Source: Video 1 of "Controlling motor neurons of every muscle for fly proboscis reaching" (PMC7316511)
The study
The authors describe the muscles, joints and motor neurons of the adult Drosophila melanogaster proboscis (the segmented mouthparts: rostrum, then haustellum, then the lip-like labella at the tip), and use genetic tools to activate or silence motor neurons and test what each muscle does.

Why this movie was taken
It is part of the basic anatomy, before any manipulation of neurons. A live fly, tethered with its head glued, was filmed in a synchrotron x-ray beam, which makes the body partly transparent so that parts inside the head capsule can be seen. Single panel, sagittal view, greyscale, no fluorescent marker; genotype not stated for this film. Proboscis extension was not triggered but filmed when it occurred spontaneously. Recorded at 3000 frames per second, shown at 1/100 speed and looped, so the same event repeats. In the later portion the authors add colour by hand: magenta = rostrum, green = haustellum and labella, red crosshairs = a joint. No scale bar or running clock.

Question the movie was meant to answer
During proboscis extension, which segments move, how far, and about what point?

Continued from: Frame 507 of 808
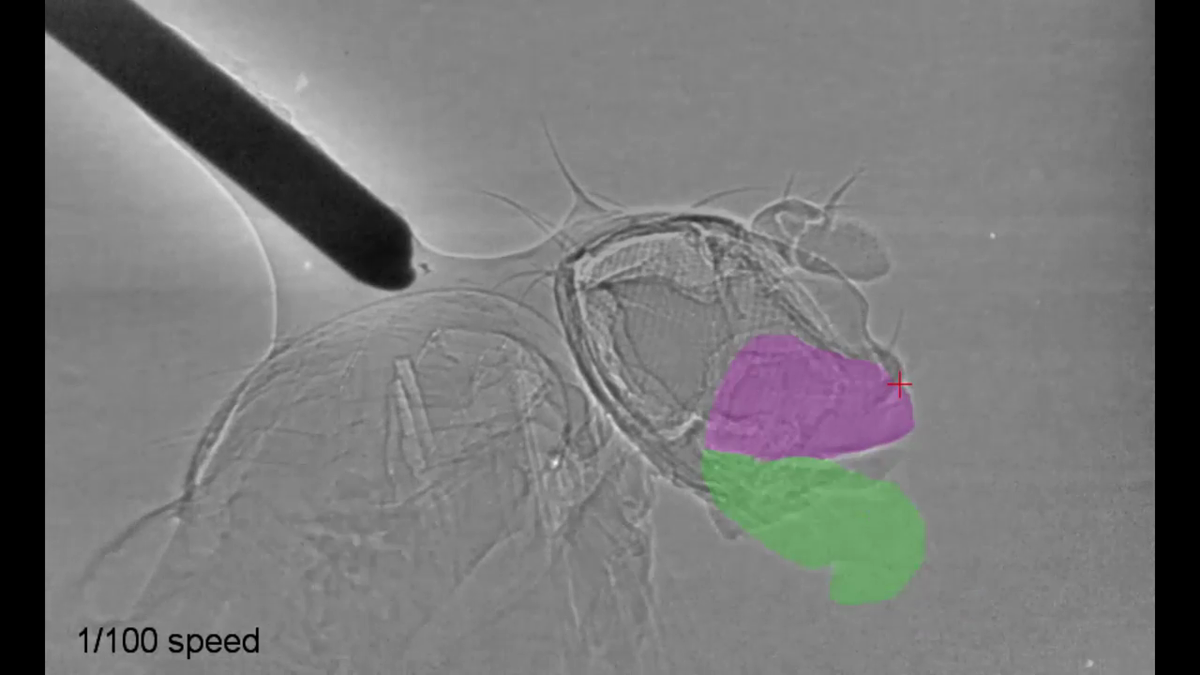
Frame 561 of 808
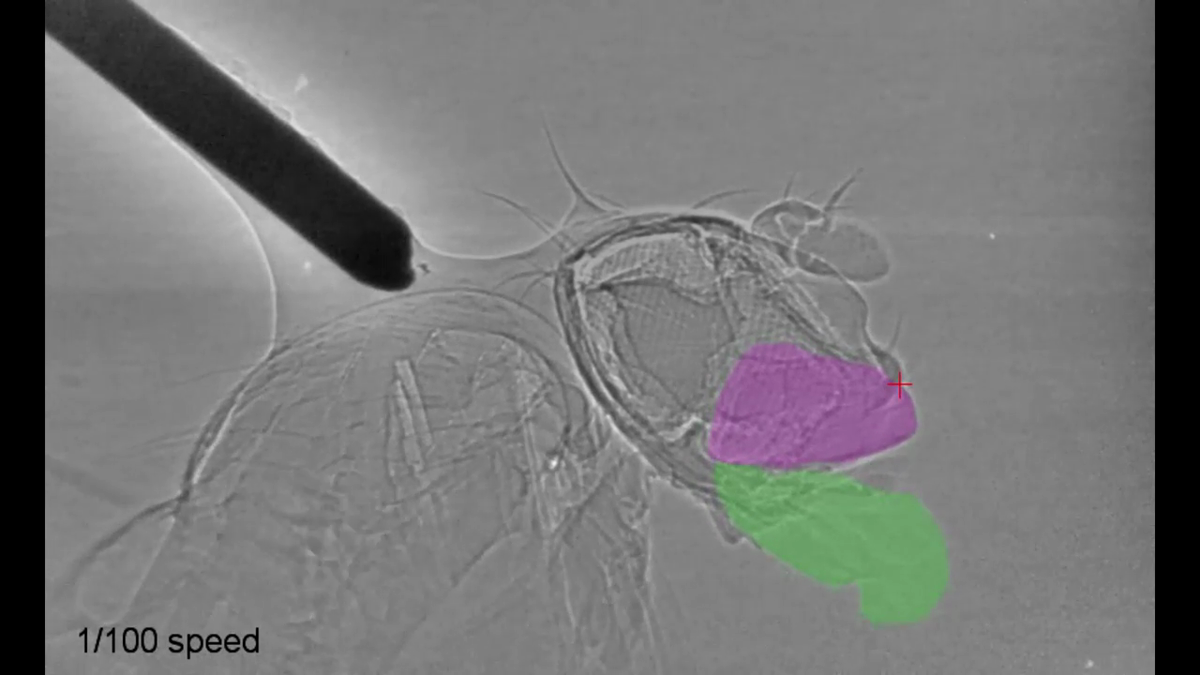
The fly is replaying the start of the same extension, in which the labella move outward while the rostrum has barely begun to turn. The tracing holds the rostrum's buried rear end still for most of the first half, but its front edge in the film beneath is already turning, slowly at first. It reaches about four degrees around the fixed front joint by the end of the interval, and the traced rear end catches up late.

Rigid carriage would take the labella forward and only slightly down. Instead they go about twice as far, mostly along the haustellum's own length, while the haustellum turns by the same angle as the rostrum. The rostrum–haustellum joint therefore does not open measurably, and the traced impression of opening comes largely from the changing outline of the labella. A slide of the haustellum on its membrane, or unfolding or filling of the soft labella, fits better. Protractors probably build up force over these 18 ms, if frames correspond. This is the same event shown again, not a second extension.

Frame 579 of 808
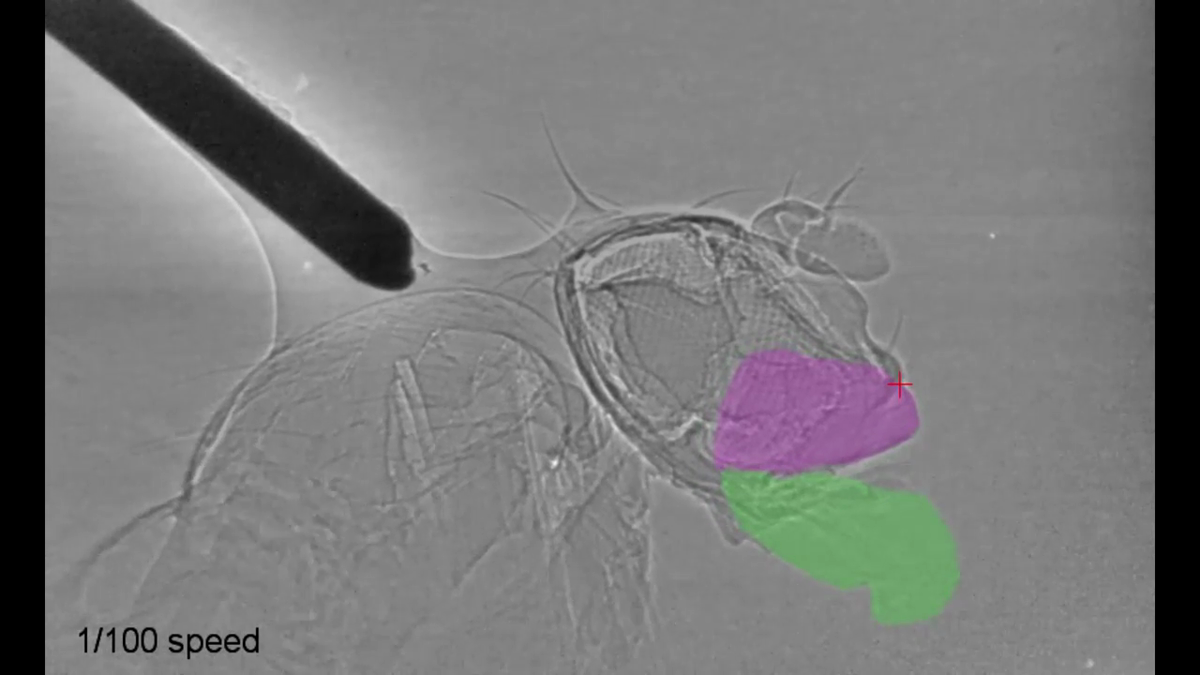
The fly turns its rostrum on the head by about two to three degrees, replaying the step described at frame 477. The rostrum's buried rear end sinks and edges forward inside the capsule while the marked joint stays against the face. The labella advance and gain little depth, although the haustellum's base drops with the rostrum.

That is close to rigid carriage about the front hinge, and the rostrum–haustellum joint opens too little to measure. Rostrum protractors probably supply the swing, while flexor tension or joint stiffness keeps the haustellum folded. The outward shift of the labella along the haustellum is now slow, so the swing of the rostrum accounts for most of their travel. The traced parts move in turn, labella then rostrum, but the film beneath shows one smooth motion, so their alternation reflects hand tracing rather than muscle order.

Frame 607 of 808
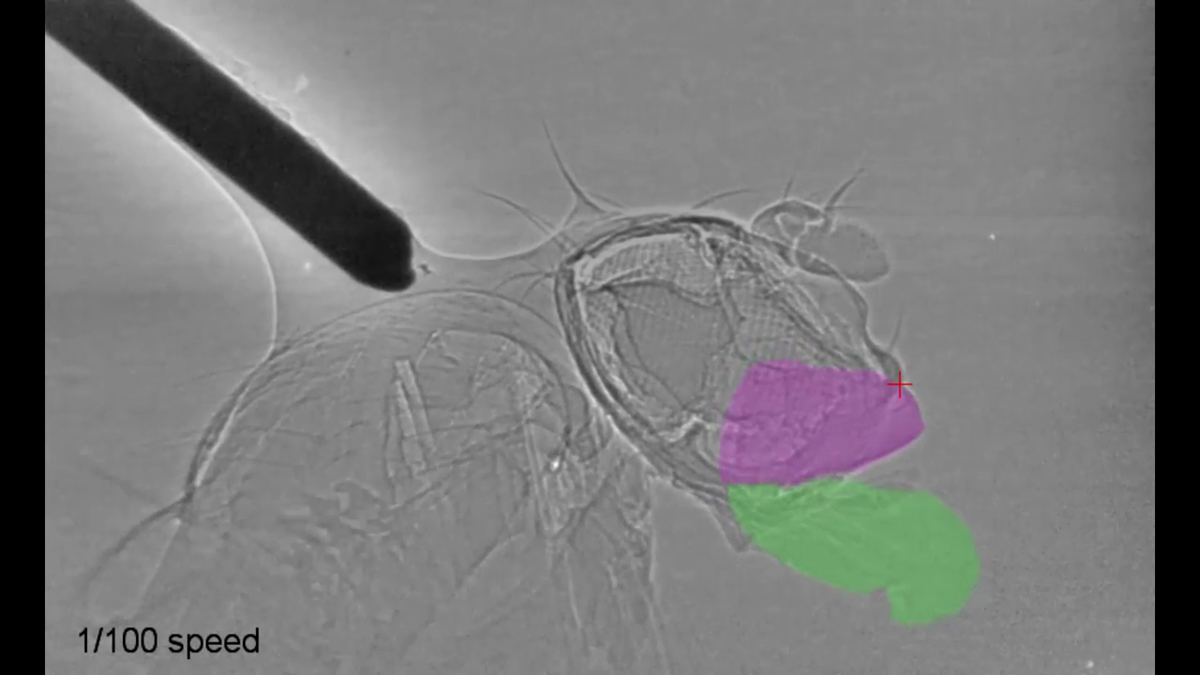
The fly pushes its mouthparts forward mainly by turning the rostrum on the head, replaying the step described at frame 505. The rostrum turns about four degrees around the marked front joint: its buried rear end sinks while its exposed lower front edge moves forward. The joint, eye and antenna hold still. The motion spreads over the interval, roughly 9 ms if frames correspond, with no sudden late surge.

The haustellum's base drops with the rostrum and the labella advance with little descent, close to rigid carriage about this hinge. The labella go slightly farther forward than that predicts, along the haustellum's length rather than by opening its joint. Protractors probably drive the swing while flexor tension or joint stiffness keeps the haustellum folded.

Because the hinge lies at the front of the face, lowering the rostrum's hidden rear carries the labella forward.

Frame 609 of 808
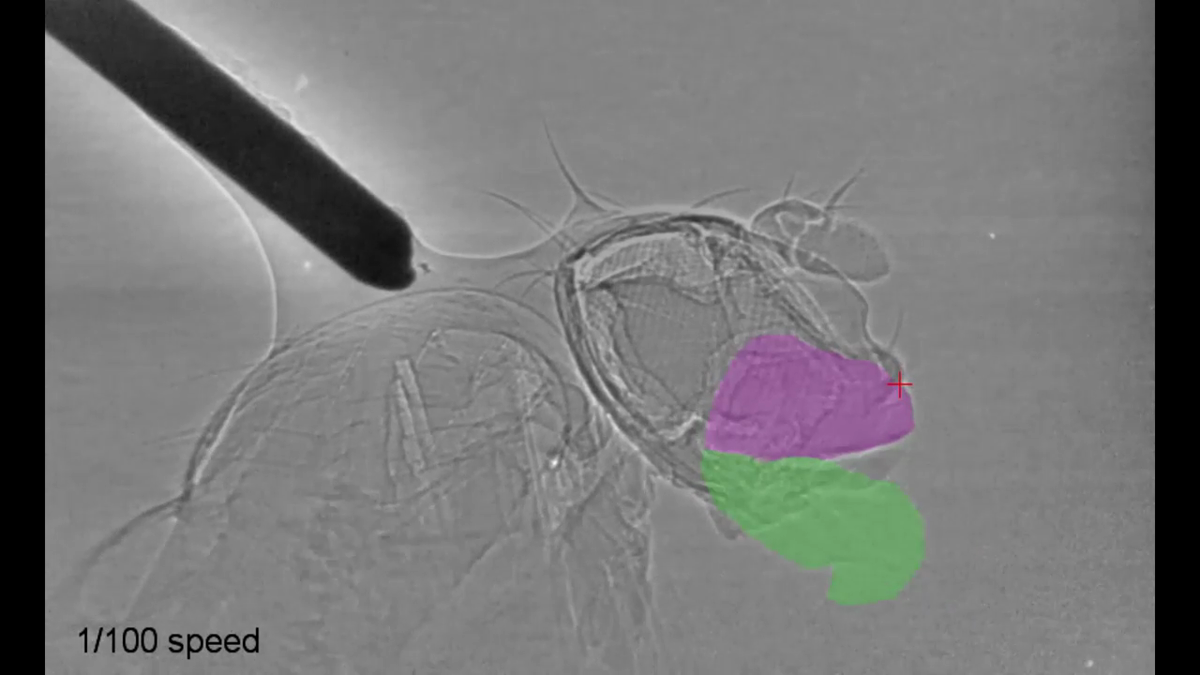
The fly did not retract its proboscis here: rostrum, haustellum and labella return together to the stowed pose in a single step, so the film has looped once more, again after about 101 frames. This is one extension replayed, and its repeats do not show that the movement is reproducible between events.

Read in the order it happened, the rostrum's buried rear end swings down by about ten degrees around the fixed front joint, while its exposed front edge tips forward. Rostrum protractors probably provide that swing. It carries the labella forward, although the haustellum stays folded beneath the rostrum.

The labella's extra travel beyond rigid carriage lies along the haustellum's length, whereas opening the rostrum–haustellum joint would swing them down and slightly back. The same extra travel shows in the untraced passes, so it is not merely uneven tracing. The haustellum sliding out, or soft labella unfolding or filling, are the likelier explanations, and there is no sign yet of effective extensor action.

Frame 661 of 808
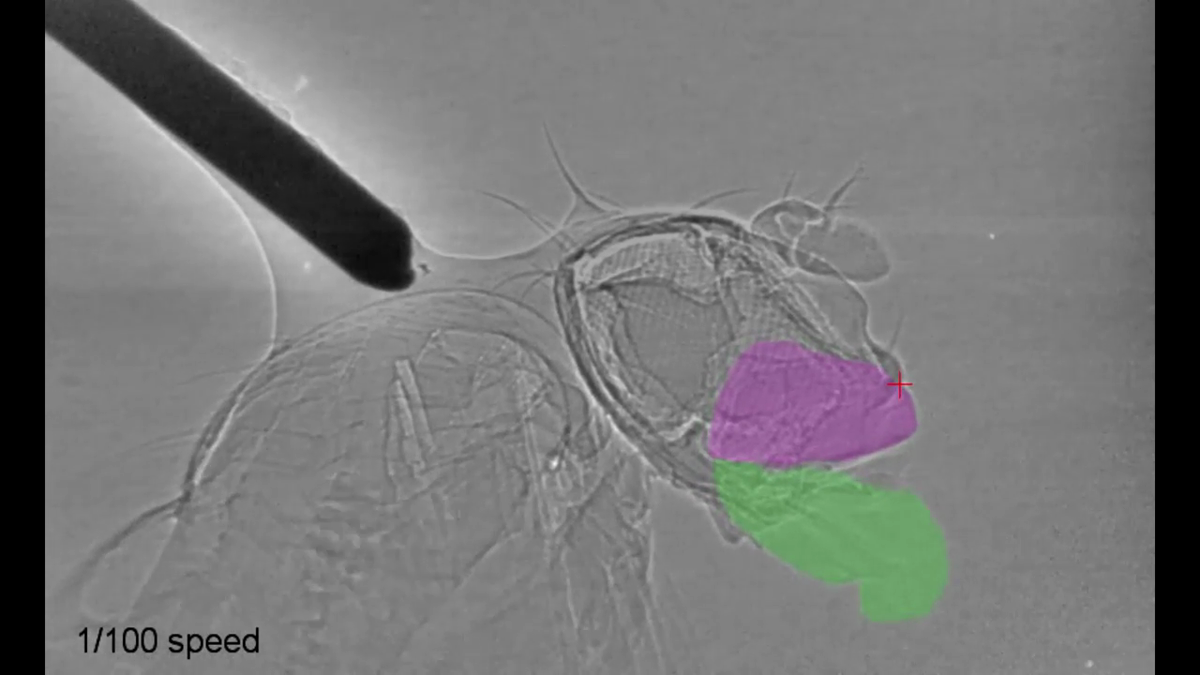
The fly replays the opening phase of the same extension: its mouthpart tip moves outward and down before most of the rostrum's turn. During the first 12 ms or so, if frames correspond, the traced rostrum seems to hold its angle, but its real front edge turns by about two degrees. It reaches nearly four degrees around the fixed front joint by the end of the interval, and the labella's motion then becomes mainly forward, as that swing predicts.

The slow early turn can explain only about half of the labella's early travel. The rest runs along the haustellum, with no measurable opening of its joint with the rostrum. The haustellum may slide on its membrane, or soft labella may unfold or fill; in larger flies, hemolymph or air pressure helps push the proboscis out. Protractor force probably builds gradually, so the later swing dominates. This replay adds no independent evidence of muscle order.

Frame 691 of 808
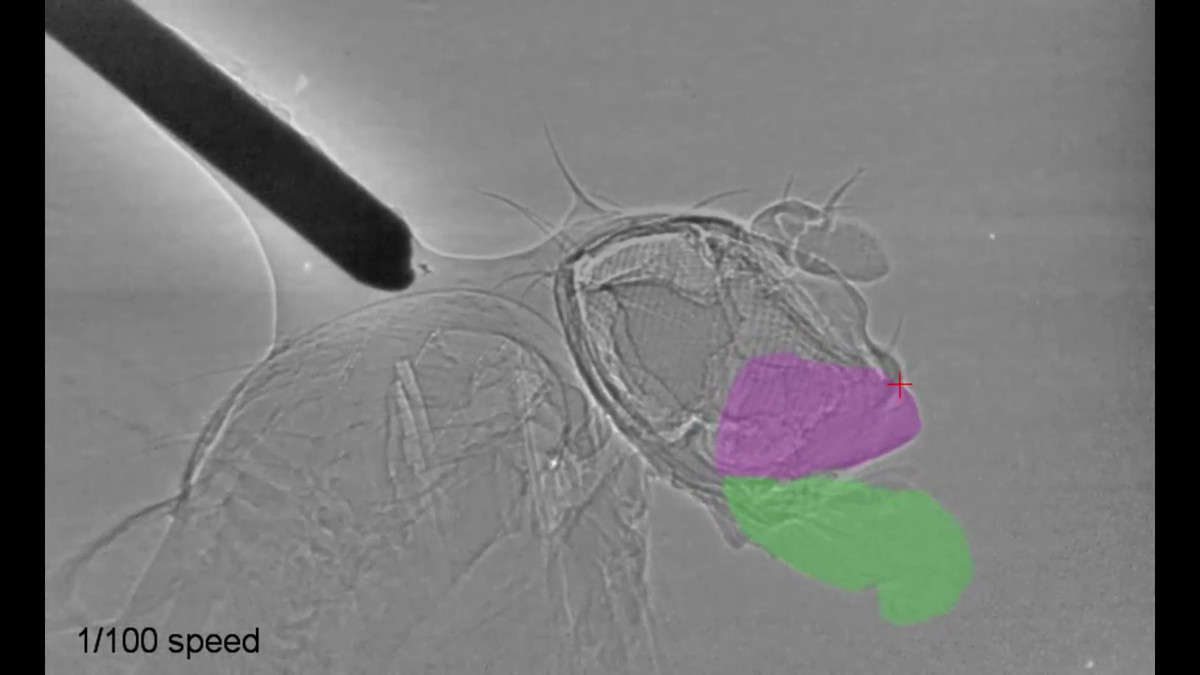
The fly swings its rostrum about four to five degrees further around the fixed front joint, replaying the same extension. The rostrum's buried rear end sinks and edges forward, while its exposed tip moves forward without descending, as a rigid turn predicts. Rostrum protractors are probably driving this.

The labella advance more than that turn explains. Their extra travel lies along the haustellum, with little added beneath its middle. That favours labellar unfolding, filling or stretching, or a slide of the haustellum, over opening of the rostrum–haustellum joint; the untraced passes show the same shift, so it is not only uneven tracing.

Elsewhere, the dark texture over the lower thorax again returns about every 13 frames. If frames correspond one to one, that is 4.3 ms, or roughly 230 beats per second, near the wingbeat of about 200 per second reported in tethered fruit flies (PMC4339832). The fly is therefore probably flying on its tether while extending, which also supports the assumed timing.

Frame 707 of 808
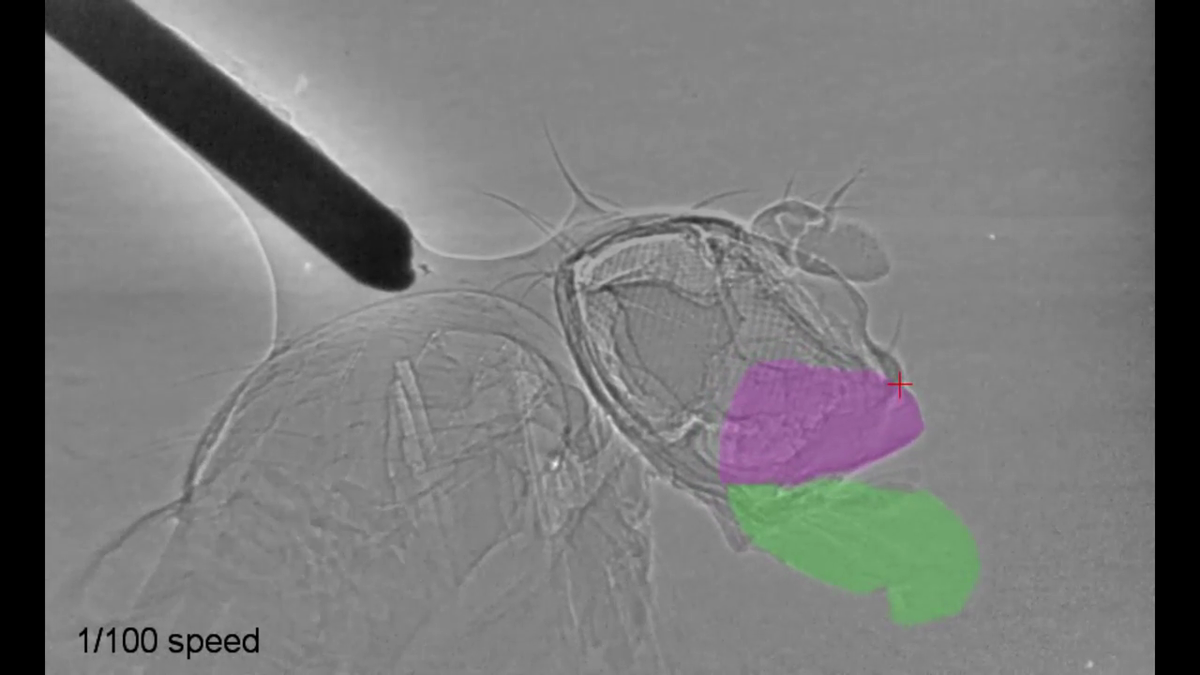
The fly carries its proboscis to the furthest point shown in each replay by turning the rostrum about two degrees more on the head, in roughly 5 ms if frames correspond. The traced rear end drops late and gives nearer three degrees, but the rostrum's front edge in the film turns steadily, so the late drop is a tracing step. The marked front joint stays put against the face, as expected if it is the hinge and the protractors supply the torque.

The labella advance with the turn, only slightly more than a rigid swing predicts and with little descent. The haustellum therefore rides along still folded, and the extra labellar travel noted at frame 691 adds little here. Flexor tension or joint stiffness is probably still holding the fold.

Texture over the lower thorax keeps its rhythm of about 13 frames, still compatible with a wingbeat near 230 per second.

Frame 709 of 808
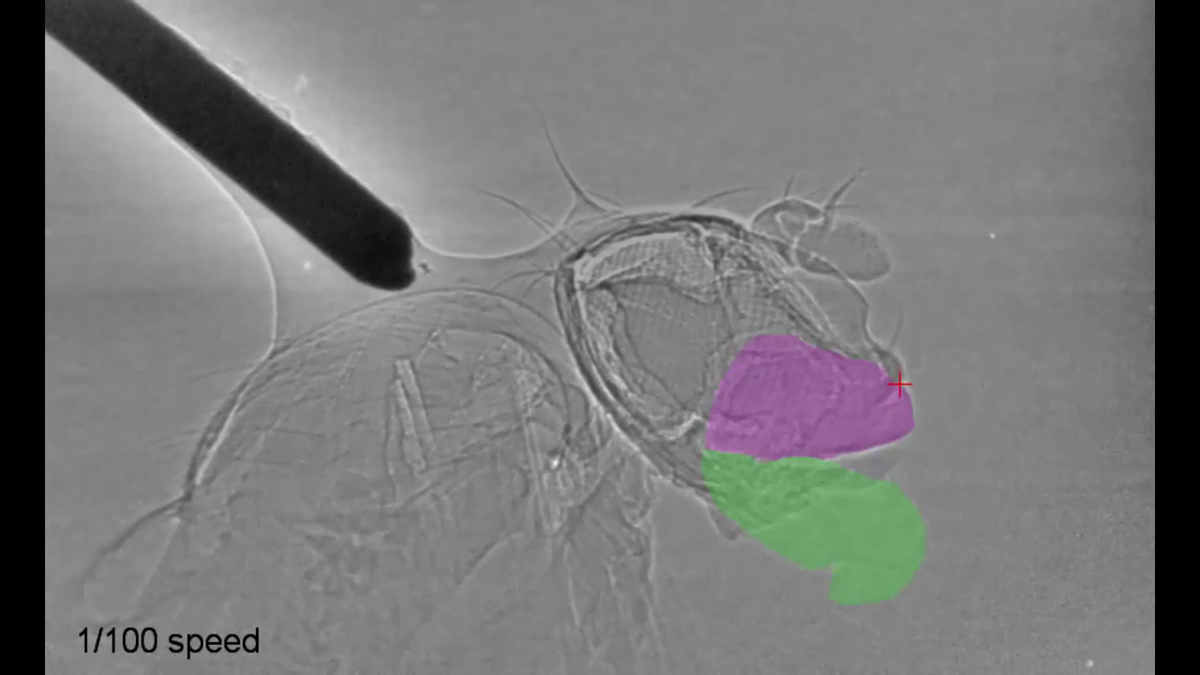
The fly did not retract its proboscis: rostrum, haustellum and labella drop back to the stowed pose in one frame, so the film has looped again, starting what should be the last replay of this single extension.

Comparing the two ends of the loop, the rostrum behaves like a stiff lever pivoting on the front of the face. Its upper rear, lower rear and exposed front tip all turn by about ten degrees, and its lower rear keeps almost exactly the same distance from the marked joint. The untraced front edge also turns about a point close to that joint. That supports a true hinge there, with little sliding of the rostrum, and protractors probably supply the torque.

The haustellum stays folded beneath it, turning with the rostrum to within a degree or two. The labella end farther forward and lower than this turn alone would carry them, but along the haustellum's length, which fits sliding or labellar unfolding rather than opening of the joint. The film stops well short of full extension, so haustellum unfolding and labellar spreading remain untested here.

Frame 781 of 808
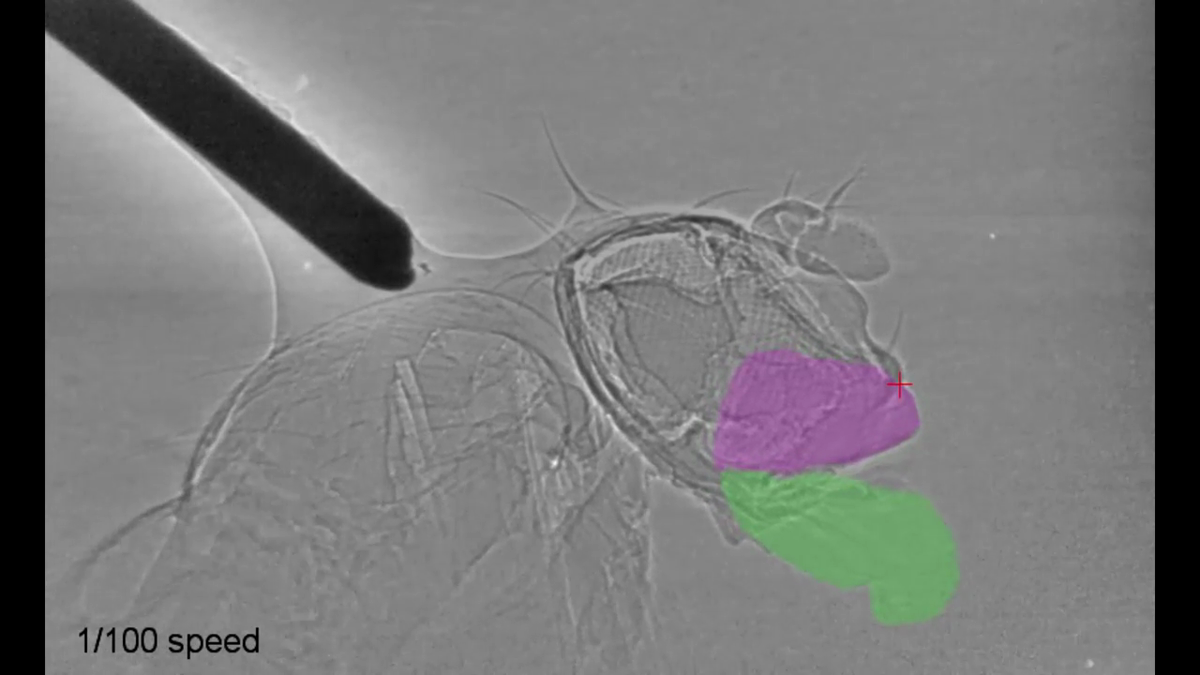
The fly replays the same extension, and the outward shift of the labella again runs ahead of the rostrum's turn. In the first 12 ms, if frames correspond, the rostrum's real front edge turns only about two degrees, and by 16 ms about three, although the tracing shows it nearly still. The labella meanwhile sink and move forward about twice as far as that turn predicts. The rostrum then swings faster, to about six degrees around the fixed front joint by the end of the interval, with its protractors as the likely drivers. The labella's motion becomes mainly forward, as that swing predicts.

The haustellum keeps its angle to the rostrum throughout, so the rostrum–haustellum joint does not open measurably. The labella's extra travel runs along the haustellum. A forward shift of the whole haustellum on soft membrane, or labellar unfolding or filling, would each fit; its buried base is too loosely traced to decide. As a replay, it cannot independently confirm any muscle order.

